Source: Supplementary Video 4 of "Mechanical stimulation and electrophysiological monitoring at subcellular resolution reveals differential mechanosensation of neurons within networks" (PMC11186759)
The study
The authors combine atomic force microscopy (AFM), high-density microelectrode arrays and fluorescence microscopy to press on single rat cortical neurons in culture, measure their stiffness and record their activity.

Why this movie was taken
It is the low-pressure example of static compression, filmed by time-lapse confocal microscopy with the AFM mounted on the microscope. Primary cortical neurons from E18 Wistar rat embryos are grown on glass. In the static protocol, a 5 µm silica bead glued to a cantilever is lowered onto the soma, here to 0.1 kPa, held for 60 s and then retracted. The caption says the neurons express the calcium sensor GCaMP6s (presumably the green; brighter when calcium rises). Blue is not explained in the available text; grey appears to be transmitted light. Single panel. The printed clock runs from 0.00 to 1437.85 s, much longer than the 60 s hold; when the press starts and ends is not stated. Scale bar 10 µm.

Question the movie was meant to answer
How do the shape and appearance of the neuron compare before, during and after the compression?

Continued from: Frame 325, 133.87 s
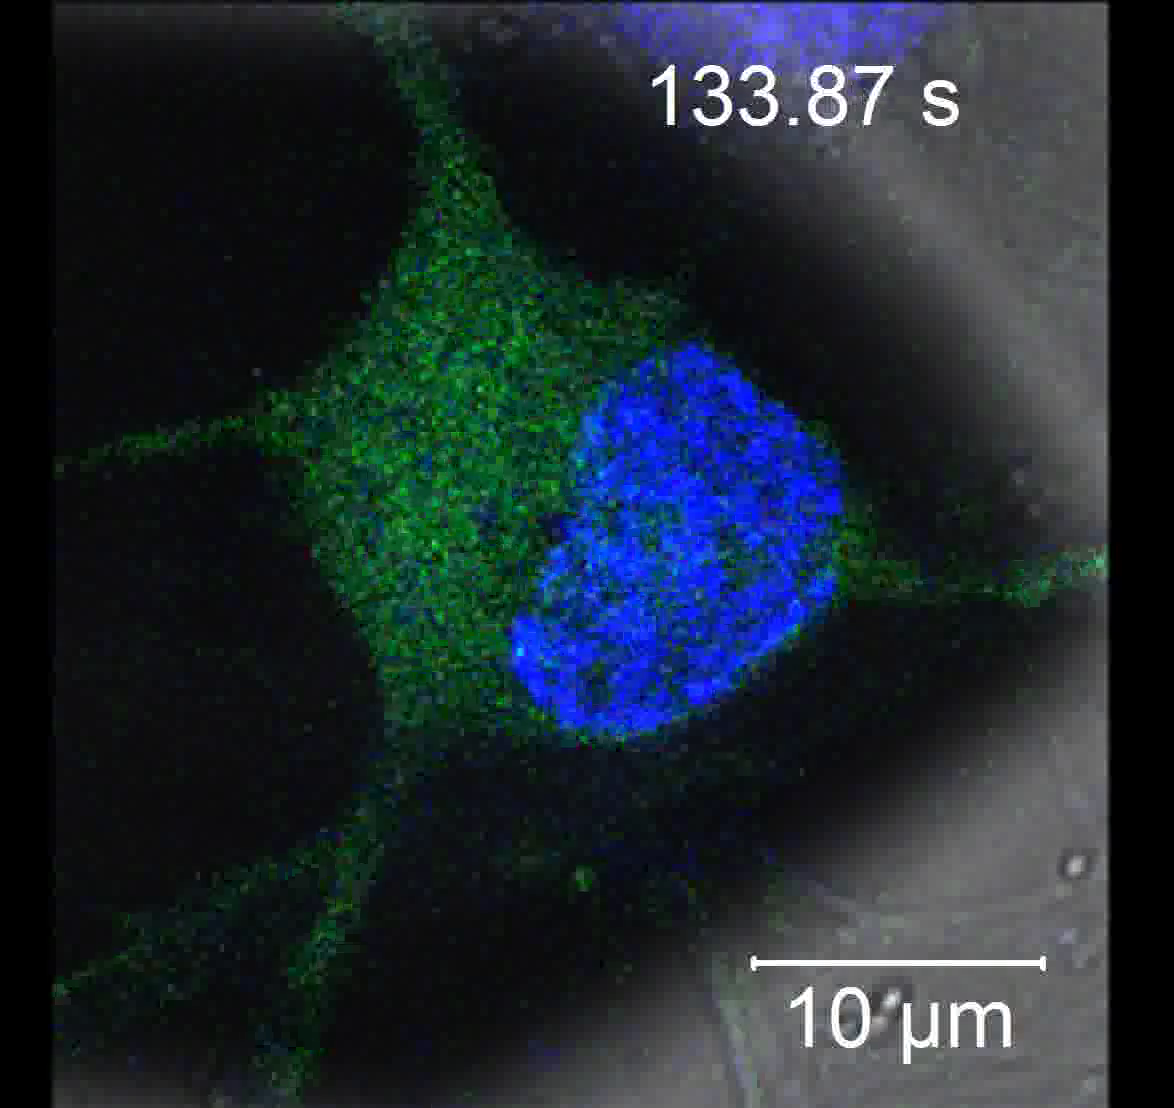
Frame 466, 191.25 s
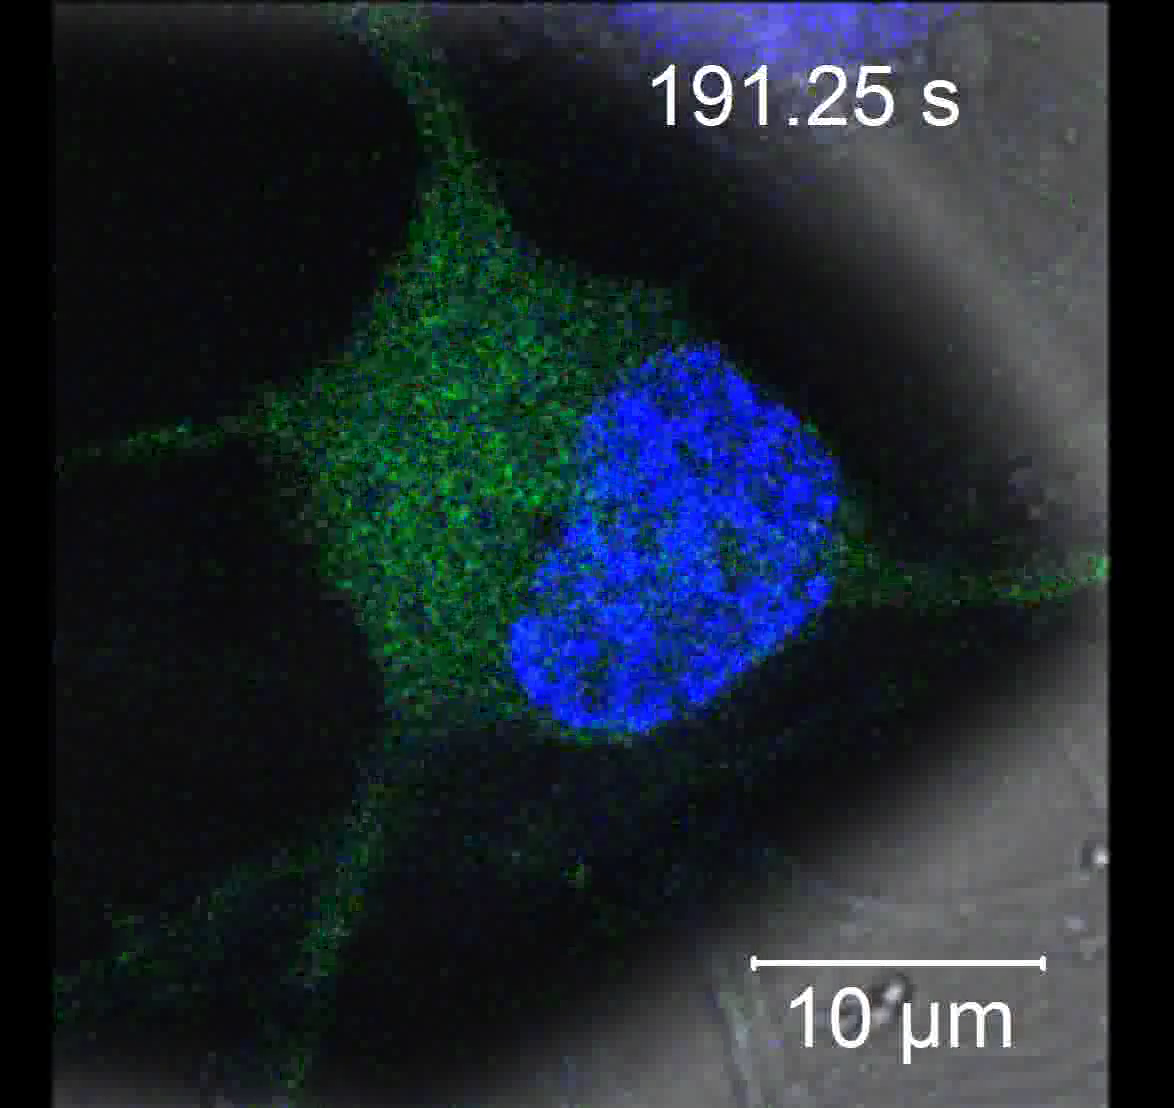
The neuron settles over another 57 s, now almost two minutes after the presumed release, and its recovery levels off short of the starting shape. The outer nuclear border draws in by only another 0.1 µm or so, the nucleus stays near 11.3 × 13.1 µm, and the notch remains shallow. The dark bodies in the cytoplasm creep another tenth or two of a micrometre toward their old places, yet the one nearest the soma centre is still about 0.8 µm away. This pattern suggests a large elastic part, a viscous part fading over about a minute, and a remainder that may be plastic, although a slightly different optical section could contribute. Slow cortical remodelling by actin and myosin could still be under way, but it moves no visible boundary.

GCaMP6s stays diffuse, with no sustained surge or wave, so the cell shows no sign of the lasting calcium overload expected from a leaking membrane. Some thin neurites fade somewhat more than the soma, probably through bleaching or a slight focus drift away from them; falling calcium cannot be separated from these. They can still be traced to the soma, which does not bleb, so there is no evidence of retraction or delayed injury.

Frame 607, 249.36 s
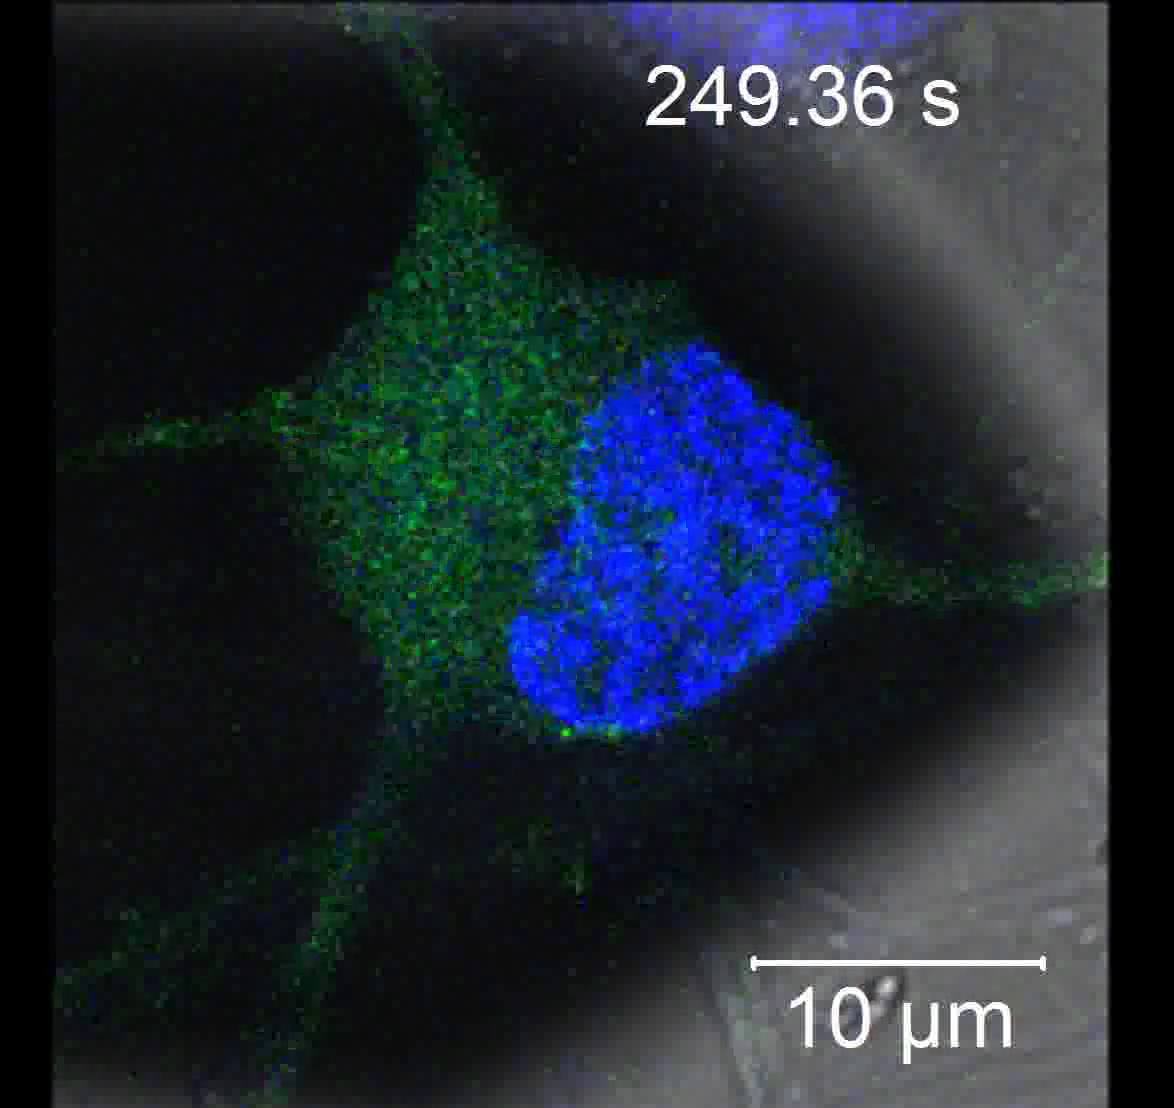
The neuron keeps its recovered shape for another 58 s, now almost three minutes after the presumed release, so neither slow creep nor delayed swelling is evident. The nucleus holds its width, outer border and notch to within the frame-to-frame flicker. Its lamina and chromatin, together with the surrounding cytoskeleton, therefore seem to have settled into a stable force balance. Dimmer patches recur within the nucleus, perhaps nucleoli or other DNA-poor regions if the label is a DNA dye, but they are too noisy to show whether pressing rearranged chromatin.

GCaMP6s remains dim and diffuse, with no sustained surge or wave. A small bright spot beside the nucleus appears only at the end, so it cannot be called a local calcium event. The neurites still reach the soma, which does not bleb; their distal parts remain faint but do not fade clearly further, so the earlier fading was not the start of a progressive retraction.

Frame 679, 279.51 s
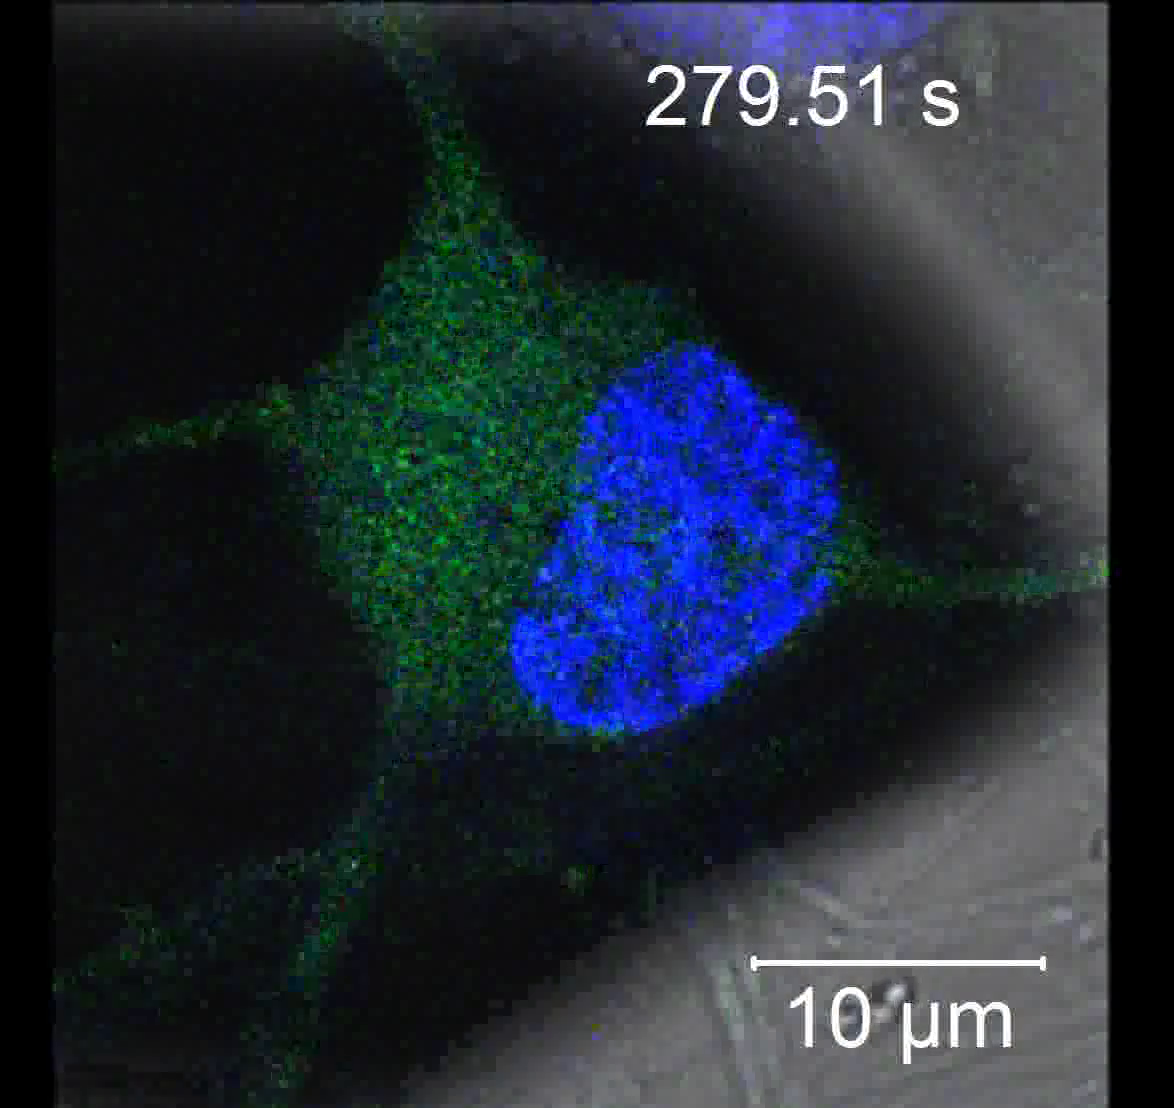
The neuron holds its recovered shape through this interval, while the cantilever apparently starts to move again at its very end. The nucleus keeps its width, outer border and notch, and the neurites stay attached, so cortex, cytoskeleton and nucleus remain in stable balance more than three minutes after the presumed release.

Only in the last frame does the cantilever shadow pull in along the side below the nucleus, letting transmitted light reach closer to the cell, while its other edge is unchanged. If the image is scanned line by line, movement may have begun partway through this scan, after most of the soma was recorded. The unchanged nucleus therefore cannot yet show whether the cell feels this movement. Further withdrawal is plausible, but repositioning or a new approach cannot be excluded.

GCaMP6s stays dim and diffuse, with no sustained surge or wave. The bright spot beside the nucleus does not persist, so it was probably noise or a very brief signal.

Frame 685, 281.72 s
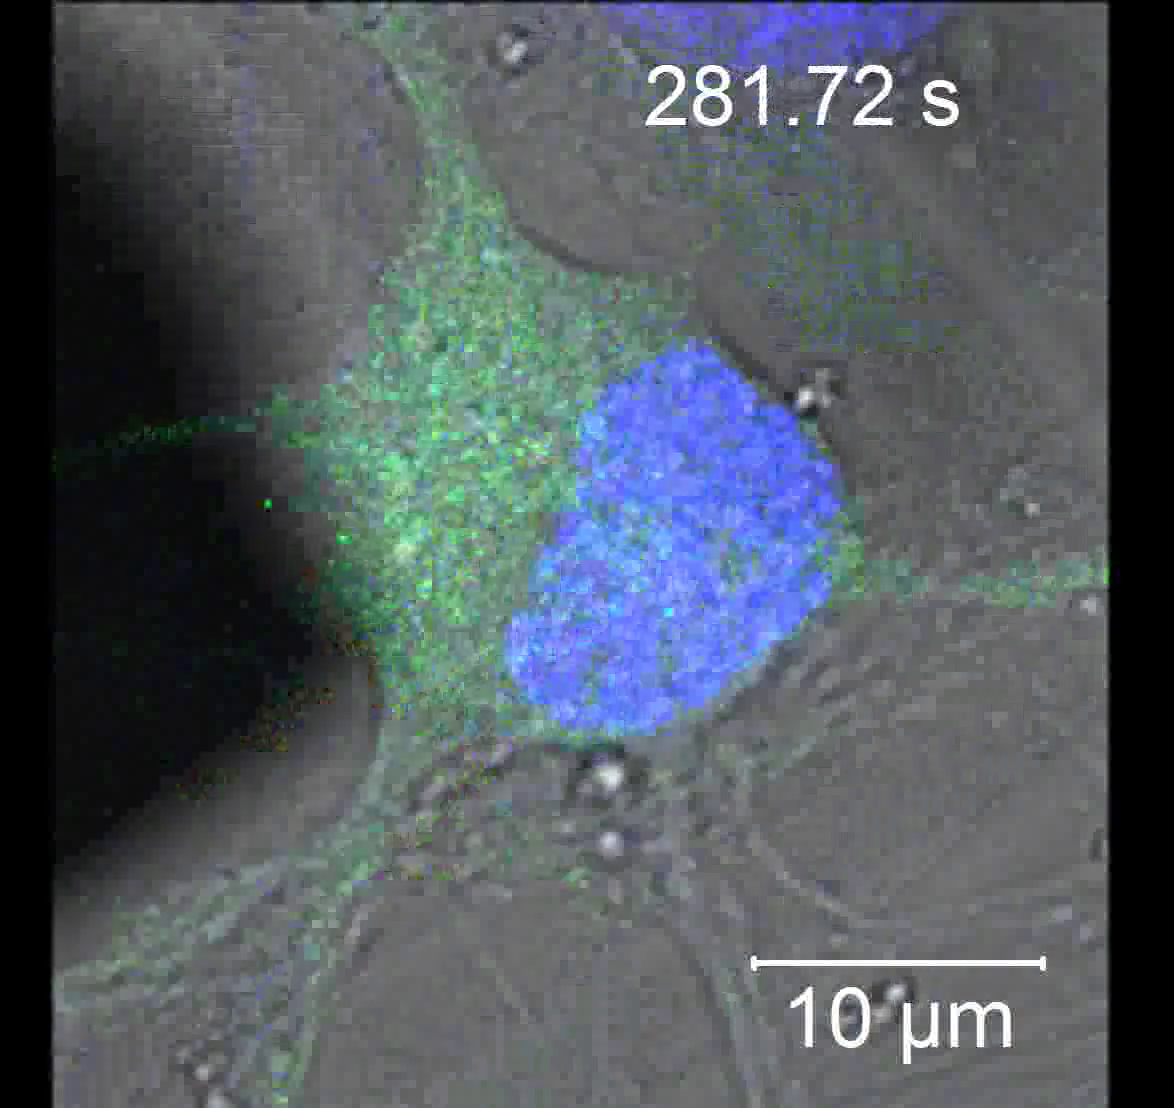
The neuron keeps its shape while the cantilever slides away sideways, so the movement begun at 279.51 s is a withdrawal, not a new press. The shadow sweeps across the soma in about 2 s, yet the nucleus, its notch and the neurite attachments stay put. A bead still firmly stuck to the membrane should have dragged or tented the soma, so the bead had probably already detached, as the earlier recoil suggested.

The GCaMP6s signal seems to jump, but this is not a calcium rise: the brightening follows the shadow's edge, lifts the nucleus and background too, and leaves still-shaded cytoplasm dim partway through. Transmitted light is simply being added, and a small calcium change could hide beneath it.

That light now shows a smooth soma margin without obvious blebs and neurites joining a surrounding mesh of processes. The round, refractile bodies beside the soma lack clear GCaMP6s and are probably debris, though no uncovered view before pressing exists for comparison.

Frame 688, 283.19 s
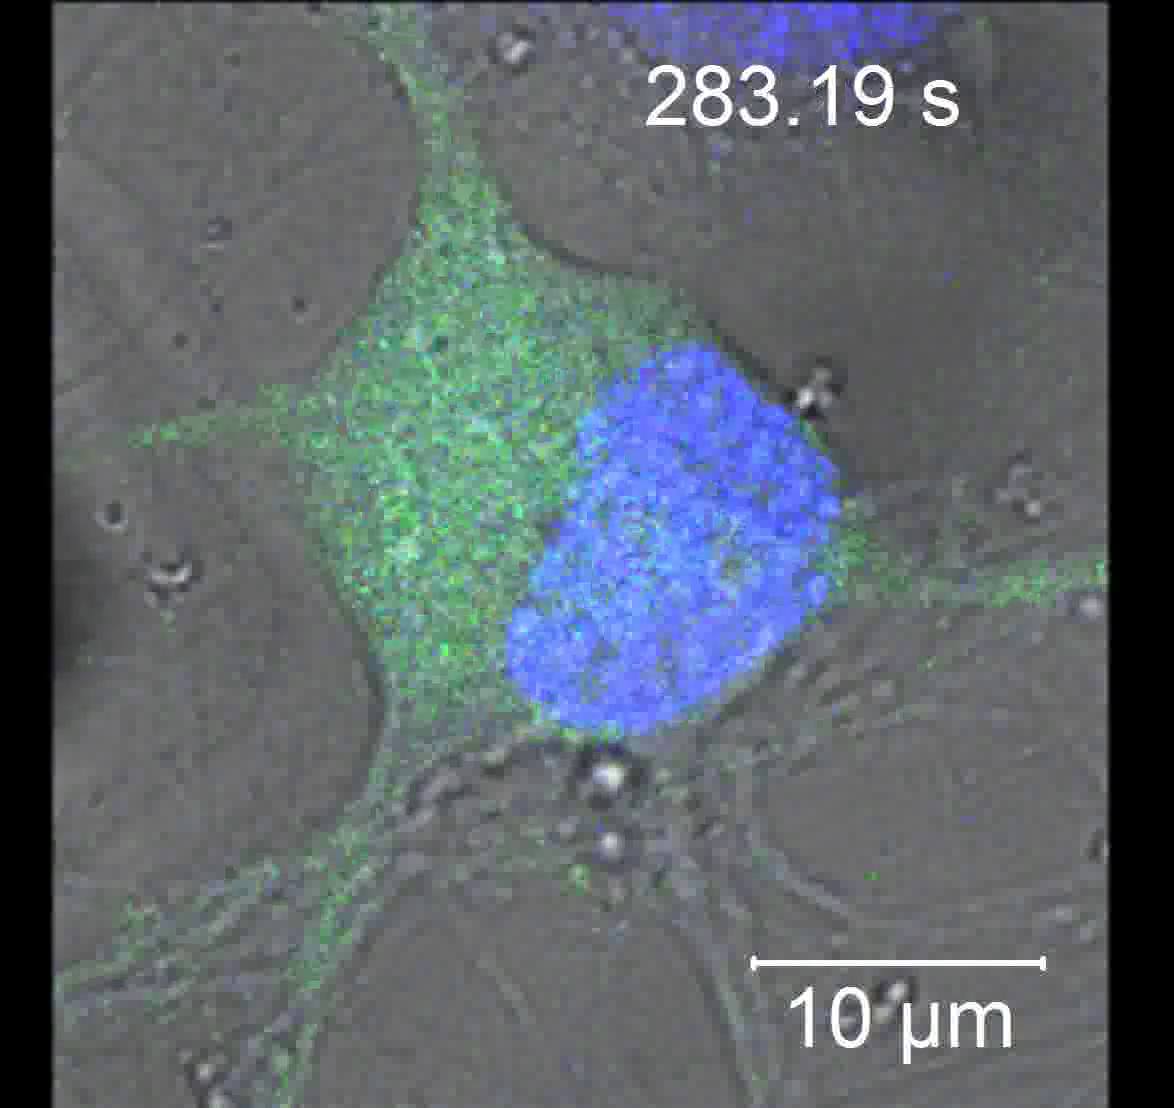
The neuron keeps its recovered shape as the cantilever clears its last covered side, so the withdrawal again leaves no mechanical trace. The newly exposed soma margin is smooth and curves inward between neurite roots, with no bleb, tear or visible membrane tether trailing after the bead. Such inward arcs are typical of an adherent cell whose actomyosin cortex pulls between anchored points, so cortical tension and adhesion are probably intact. The nucleus and its notch do not move.

GCaMP6s shows no surge or wave once the soma is evenly lit, making a large calcium response to withdrawal unlikely. The side neurite stays attached; its tip seems shorter only because added transmitted light hides its faint end, so this is not retraction.

A neighbouring nucleus at the field's edge carries the nuclear label without clear surrounding GCaMP6s, supporting a general DNA dye and suggesting that this neighbour expresses little or no sensor.

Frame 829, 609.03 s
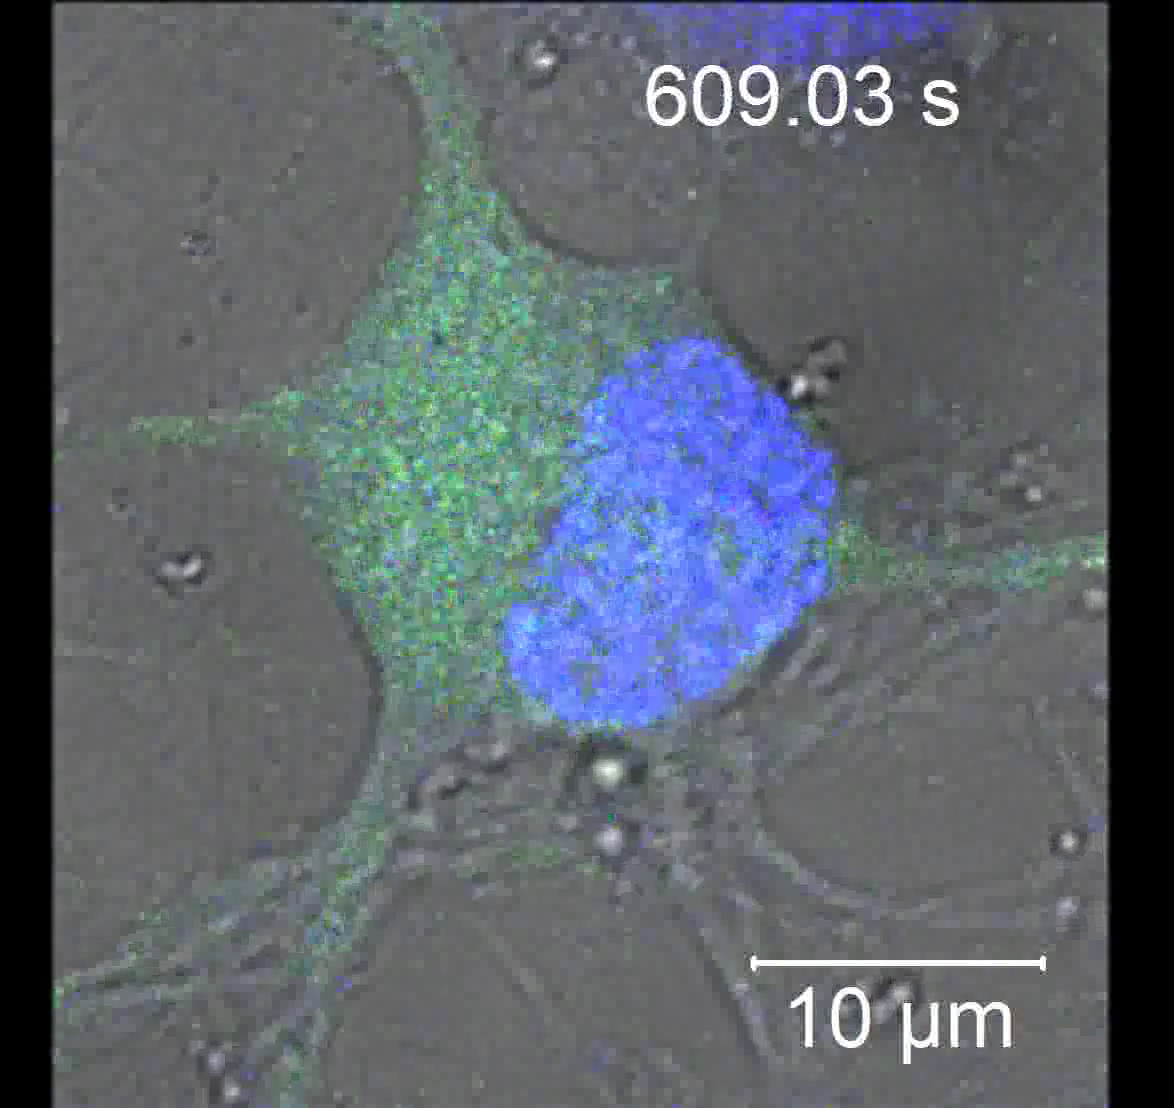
The neuron keeps its partly recovered form for more than five minutes after the cantilever clears, now almost nine minutes after the presumed release. The nucleus stays near 11.4 × 13.3 µm with a shallow notch, and it shifts by only about 0.2 µm, together with the debris beside it, so neither nuclear softening nor late swelling is evident. The side neurite keeps its length, supporting the view that it had not retracted.

What does change is slow and comes from the living network. The neighbour's nucleus and a particle near it creep about 1 µm sideways, mostly after 340 s, and the upper neurite bends by a few tenths of a micrometre the same way while the pressed cell's nucleus does not follow. Uniform stage drift cannot explain this; neurite tension and ordinary remodelling or migration of the neighbour probably do, though uneven drift is possible. Nothing ties it to the press.

GCaMP6s in the soma declines smoothly by about a tenth, as bleaching would give, with no sustained rise and no excursion clearly above the noise, so delayed calcium overload looks unlikely. From about 300 s the frames are roughly 5 s apart, so a brief transient of a second or two could still fall between them.

